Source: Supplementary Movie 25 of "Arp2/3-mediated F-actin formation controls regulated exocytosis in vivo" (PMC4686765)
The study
The authors film regulated secretion in salivary glands dissected from third-instar Drosophila larvae and cultured ex vivo. They use fluorescent reporters, drugs and RNAi to test what the actin cytoskeleton and its regulators do in it. The gland cells hold large secretory granules (3-8 µm across) filled with mucin-type glue proteins, which are released across the apical membrane into the gland lumen.

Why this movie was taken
It belongs to the RNAi tests. WASp, an activator of the Arp2/3 actin nucleator, is knocked down in the gland. The single channel, shown in white, is Sgs3-GFP, a tagged cargo protein that reports cargo inside granules and cargo already in the lumen; neither membrane nor actin is labelled. One panel, confocal, the full imaging frame from which a magnified companion movie was taken. The printed clock (h:min:s) runs from 00:00:00 to 00:59:50, about 10 s per distinct frame. Scale bar 5 µm according to the caption; the printed label is hard to read.

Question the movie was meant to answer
With WASp reduced, what happens over time to individual granules and the cargo in them?

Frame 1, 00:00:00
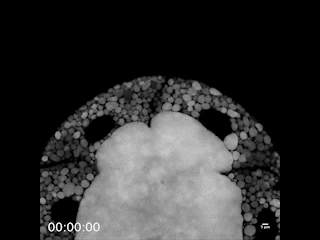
The gland is in the middle of secreting: its cells are still packed with Sgs3-GFP granules, yet the lumen they surround is already full of released glue. This is a section through the rounded end of the gland, where a single layer of large epithelial cells encloses the lumen. The big cargo-free ovals are probably their polyploid nuclei, and the dark seams between granule fields are cell borders. Where these seams meet the lumen, the apical outline is notched, and between notches each cell's apical surface is bowed outward around the glue, probably reflecting luminal pressure.

In normal glands, a granule fuses with the apical membrane, acquires an actin coat, and is squeezed empty by actomyosin as its membrane collapses or is folded in. Viscous mucin in so large a vesicle is unlikely to leave quickly through a pore unaided. WASp activates Arp2/3, which builds branched actin, so its knockdown tests whether that network is needed after fusion, for expulsion or for handling the granule membrane.

The filled lumen shows that earlier release occurred, though not whether it predates effective knockdown. Granules vary in size and brightness, and an unusually large one lies against the apical surface. Without a membrane or actin label, one frame cannot tell whether it is docked, already fused and stalled, or the product of granules merging.

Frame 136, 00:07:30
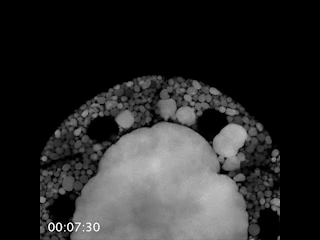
With WASp reduced, some granules near the apical surface enlarge instead of emptying. The outsized one grows about fivefold in cross-section, from roughly 14 to 30 µm across, and becomes two-lobed. Similar bodies start as small bright granules at about three minutes near the border of the same cell and in the neighbouring cell. Most basal granules change little, so this is not general swelling.

The largest body brightens slightly as it grows while the lumen dims, so it must gain cargo rather than water alone. It could merge with neighbouring granules or receive lumenal glue through an open fusion pore. Its lobes favour merging; its smooth, continuous growth and near-lumenal brightness favour inflow. Both may operate. The other two bodies dim somewhat as they widen, so water may enter those.

Beside the largest body, a small granule on the apical surface brightens by half within about ten seconds at 00:35 and stays bright. Glue granules acidify before release, which quenches Sgs3-GFP (PMC9813115), so a fusion pore has probably opened there without emptying it. Nearby, the apical surface moves inward and the notch between cells flattens while the lumen widens farther down, so glue is redistributing. Probably, without enough branched actin, fused membranes cannot contract.

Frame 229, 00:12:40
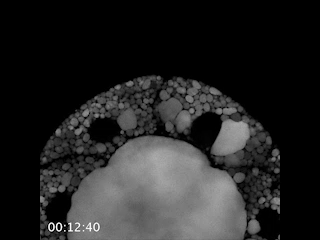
With WASp reduced, the enlarged compartments still hold their cargo five minutes later. The largest loses its two lobes by about 9 min, becoming a single body with little further growth, as expected if merged granules relax into one. It then flattens against the nucleus, so it seems slack rather than tensely inflated.

The others behave differently: the body near the cell border and the one in the neighbouring cell expand while dimming more than the lumen does, so water entry and dilution are plausible. The border body's lumen-facing neck is gone by 10 min, when a small bright granule occupies that spot, then swells and fades in place.

In the next cell along the lumen, a granule brightens between about 8:30 and 9:00, probably as a fusion pore opens and relieves acid quenching of GFP. It swells for three minutes, its section growing by more than half, then narrows quickly from 12:15. In normal glands granules swell on fusion and then take about two minutes to open their pore and release (PMC10501449), so this could be a delayed release; a shift out of the plane would look the same.

The apical surface keeps retreating from the other bodies as the lumen narrows at its tip, so they are not being reabsorbed.

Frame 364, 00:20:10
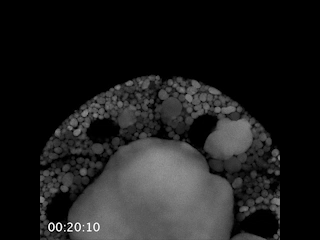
With WASp reduced, the largest compartment still fails to empty and starts growing again. From about 16 min a hazy edge spreads over the nucleus and sharpens into a new lobe, and by 20 min the outline is scalloped and about a quarter larger in section. It dims by about a quarter meanwhile, closely following the lumen, while basal granules hardly change. The growth therefore needs no extra cargo; dilution through a shared opening to the lumen would explain it, although the initial haze means part of the lobe may have risen into the plane.

New granules probably also open pores. At about 12:50, and again at 13:40 close by, a small granule at the apical surface near a cell junction brightens within ten seconds, then fades over the next minute or two while staying round and in place. This repeats the sign of fusion without prompt emptying.

The granule that narrowed in the next cell is gone by 13:40, through emptying or drift. The border body rounds up and keeps dimming, consistent with dilution. Its brighter companion blurs and vanishes by about 19 min, while the neighbouring cell's body loses its crisp edge; drift out of focus explains these as well as emptying does.

Meanwhile the lumen narrows and its scalloped apical outline smooths.

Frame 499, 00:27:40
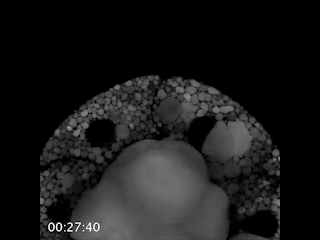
With WASp reduced, the largest compartment remains loaded, but its contents now look divided. A faint internal line appears at about 25 min, a cleft cuts in from its basal side by 26 min, and by 27:40 a sharp boundary separates a dimmer part beside the nucleus from a brighter part. Such a brightness step means the cargo is not mixing freely across it. Two compartments pressed together, exposed as the plane shifts, seem likelier than one splitting; this weakens my earlier view of a single relaxed, merged body.

One small granule may be released. It sits rounded on the lumen tip until about 26:15, then deforms and fades into a short peak of the lumen by about 27:30. That fits integration into the apical surface, so expulsion may not be blocked for every granule, though without a membrane marker movement out of the plane is not excluded. Elsewhere, hazy bodies appearing or fading could be moving through focus.

The lumen and the largest compartment's dimmer part keep fading while basal granules keep their brightness, which favours dilution over bleaching and again suggests that the compartment and lumen share fluid. Notches between cells deepen again, so the earlier smoothing was temporary.

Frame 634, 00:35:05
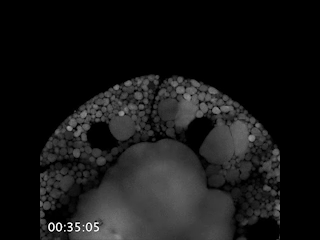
With WASp reduced, another cell now builds an oversized, cargo-filled compartment. The body beside its nucleus barely changes until about 30 min, then more than doubles in section by 35 min while the nucleus beside it becomes indented. Its sharpening edge suggests some movement into the plane, but the indentation supports real expansion. Because it stays about as bright, it probably gains Sgs3-GFP, either from merging granules or from the lumen; no connection to either is visible.

The lumen's short peak is gone by about 29 min. At about 30:30 another granule at the same apical spot brightens within half a minute, fades over a further minute or so, and then sits there, still round, at 35 min. Probably a fusion pore opens but the cargo is not squeezed out.

The largest compartment resolves into two: the dark cleft deepens between a rounded, dimmer body and a narrower, brighter one. The lasting brightness step supports separate compartments pressed together. Likewise, the border body and its growing, brighter neighbour touch without equalising, so contact alone does not mix cargo.

That bright neighbour and the basal granules hold their brightness while the lumen loses about a quarter of its own. Dilution or glue redistribution therefore explains the lumen's dimming better than bleaching.

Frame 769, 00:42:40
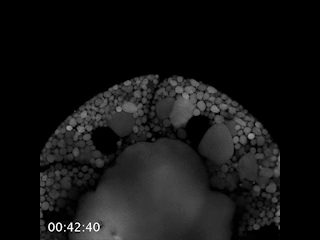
With WASp reduced, a cluster of granules turns abruptly into one irregular, oversized compartment. It lies beyond the largest compartment, near the border with the next cell but apparently on this cell's side of it. Granules there lose their separate outlines between about 38:45 and 39:30; at 39:40 the whole ragged network nearly doubles in brightness within about ten seconds, its scalloped edge moulded around neighbours. By about 40:50 a smooth, dimmer oval lies there, with brighter pieces beside it. Brightening together fits granules that had already merged and then lost acidity through one opening, perhaps to the lumen; the rapid rounding and dimming fit membrane relaxation and dilution. No opening is visible.

At 41:45 a small granule between this oval and the lumen flashes for about ten seconds and is gone, possibly a quick release or collapse. Such an outcome would not contradict the stalled ones: after Arp3 knockdown, fusion pores often fail to expand or to stabilise, giving mixed fates (PMC10501449).

The largest compartment keeps its size, but its brighter partner narrows and is replaced by ordinary granules. The partner probably left the plane, though emptying isn't excluded.

In the neighbouring cell, the body beside the nucleus dims and becomes angular, suggesting a slack membrane rather than inflation, while a brighter oval appears next to it from about 37 min.

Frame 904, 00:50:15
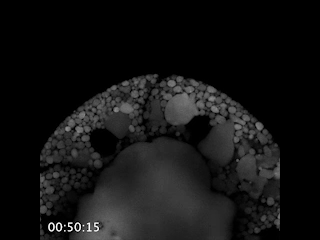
With WASp reduced, the largest compartment now appears to merge with a neighbouring granule. A dim granule has lain against its basal side since before 43 min. Between about 45:30 and 46:15 this granule brightens by over a third while its boundary stays sharp; then, at about 48:00, within some 15 seconds, the boundary vanishes and the compartment extends a lobe there at its own, dimmer brightness. Loss of focus alone would not do this. The two touched for minutes first, so opening the membranes, not touching, seems limiting. The earlier brightening is probably loss of acidity, perhaps through a pore too narrow for mucin.

Near the border with the next cell, a granule nearly doubles in brightness at 44:25 within ten seconds, then swells and dims over the next minute into a wide, faint body that persists. Another flares at about 45:50 and fades slowly. Both fit pore opening followed by dilution rather than squeezing. The nearby oval becomes nearly continuous with a ragged body below it.

The border body's brighter neighbour rounds up by about 46 min, and the dark line between it and a very bright granule on its basal side fades, leaving a pointed tip; the two are probably merging, slowly. The border body narrows and blurs; compression, emptying or drift could explain that. The apical outline barely changes.

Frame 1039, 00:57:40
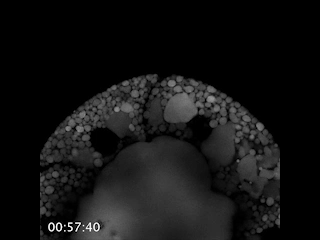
With WASp reduced, the oversized compartments stay loaded to nearly an hour, and none visibly discharges into the lumen in this interval. The largest keeps the lobe it gained earlier, consistent with the proposed merger being stable, but its section shrinks slightly and it dims only a little, so growth has paused, at least in this plane.

The border body's brighter neighbour gradually loses its pointed extensions and becomes a smooth, rounded triangle with almost no loss of brightness. Its membrane is probably relaxing around retained cargo after the apparent merging, within limits set by the granules and nucleus pressing on it.

Basal to the largest compartment, an elongated granule is replaced between about 55 and 56:30 by a broader, curved one. Two granules may have merged, but nearby granules sharpen or brighten and the nuclear profile narrows, so a shift in plane is equally plausible.

The apical outline barely moves, and the ragged body near the border with the next cell persists. The failure to empty therefore looks lasting for these compartments rather than a brief delay, while many basal granules remain ordinary in size.

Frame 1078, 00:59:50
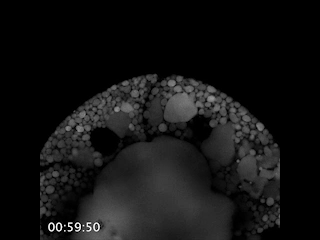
With WASp reduced, a granule just above the apical surface, below the border body's brighter neighbour, probably opens a fusion pore but does not empty. It is dim and unchanged until 58:00, jumps to clearly brighter than the granules around it by 58:30, then fades over the next minute while widening slightly and keeping a crisp, round outline. Its neighbours do not brighten with it, so a focus shift is a poor explanation. The sudden rise fits loss of acid quenching of GFP, and the slower fading with swelling fits water entry and cargo dilution. The pore itself is not visible, and only about 80 seconds of follow-up remain, so delayed expulsion cannot be excluded.

The older oversized compartments keep their shape and cargo to the end. Together these suggest that granules can still fuse late in the hour, and that the step failing without enough WASp comes afterward: squeezing out cargo and keeping the fused membrane under control.

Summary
In normal glands, a glue granule fuses with the apical membrane, acquires an actin coat, and is squeezed empty by actomyosin. Here WASp, which activates Arp2/3 to build branched actin, is reduced. The lumen is full of Sgs3-GFP at 00:00, so release had occurred earlier, possibly before knockdown took effect. By 07:30 the largest granule has grown about fivefold in section without dimming, so it gains cargo; others dim as they swell, suggesting water entry. From 12:40 to 20:10 the largest grows again but dims with the lumen, as dilution would produce. Another cell's compartment expands against its nucleus by 35:05. Individual granules repeatedly brighten within seconds to half a minute (00:35, 09:00, 12:50, 13:40, 30:30, 44:25, 58:30), consistent with fusion pores opening, and most then swell or fade in place. At 39:40 a whole cluster brightens together and becomes an oval. At about 48:00 the largest compartment probably merges with a neighbour. The main compartments remain loaded at 59:50. Meanwhile the lumen narrows and dims, while many basal granules stay ordinary.

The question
Partly answered. With WASp reduced, granules near the lumen probably still fuse, but many fail to empty promptly and some become large, irregular compartments holding cargo for tens of minutes. Growth shows between 00:00 and 12:40, persistence at 35:05, 50:15 and 59:50, and probable merging near 48:00. The block may not be complete: a granule narrows and disappears after 12:15, one fades into the lumen tip near 27:30, and one flashes and vanishes at 41:45. Each could be release or movement out of the plane. The movie cannot prove that expulsion and membrane control are the failing steps: membrane and actin are unlabelled, no pore is seen, and there is no control gland here. Whether compartments grow by granule merging, lumenal backflow or both stays open.

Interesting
1. Touching compartments keep different brightness for many minutes (27:40 to 35:05), and the granule that joins the largest compartment brightens about two minutes before its cargo mixes (45:30 to 48:00). A narrow pore may pass protons before mucin. I am fairly confident of the sequence, less of the cause. A membrane marker plus a small lumenal dye would test it.

2. The largest compartment dims with the lumen until about 40 min, whereas the border body's brighter neighbour holds its brightness from about 29 min to the end while the lumen loses about half. The first may be open to the lumen and the second sealed, or joined through a narrow pore. Confidence is moderate, because pH and cargo density also affect brightness. Extracellular dye in the lumen and a pH-insensitive cargo tag would separate these.

3. The lumen loses most of its brightness while basal granules lose little, so bleaching is unlikely to be the main cause. Fluid entry, glue flow along the gland or tissue movement could explain it. Confidence is moderate against bleaching, low for the alternatives. Volume imaging of the whole gland with an inert lumenal dye would help.

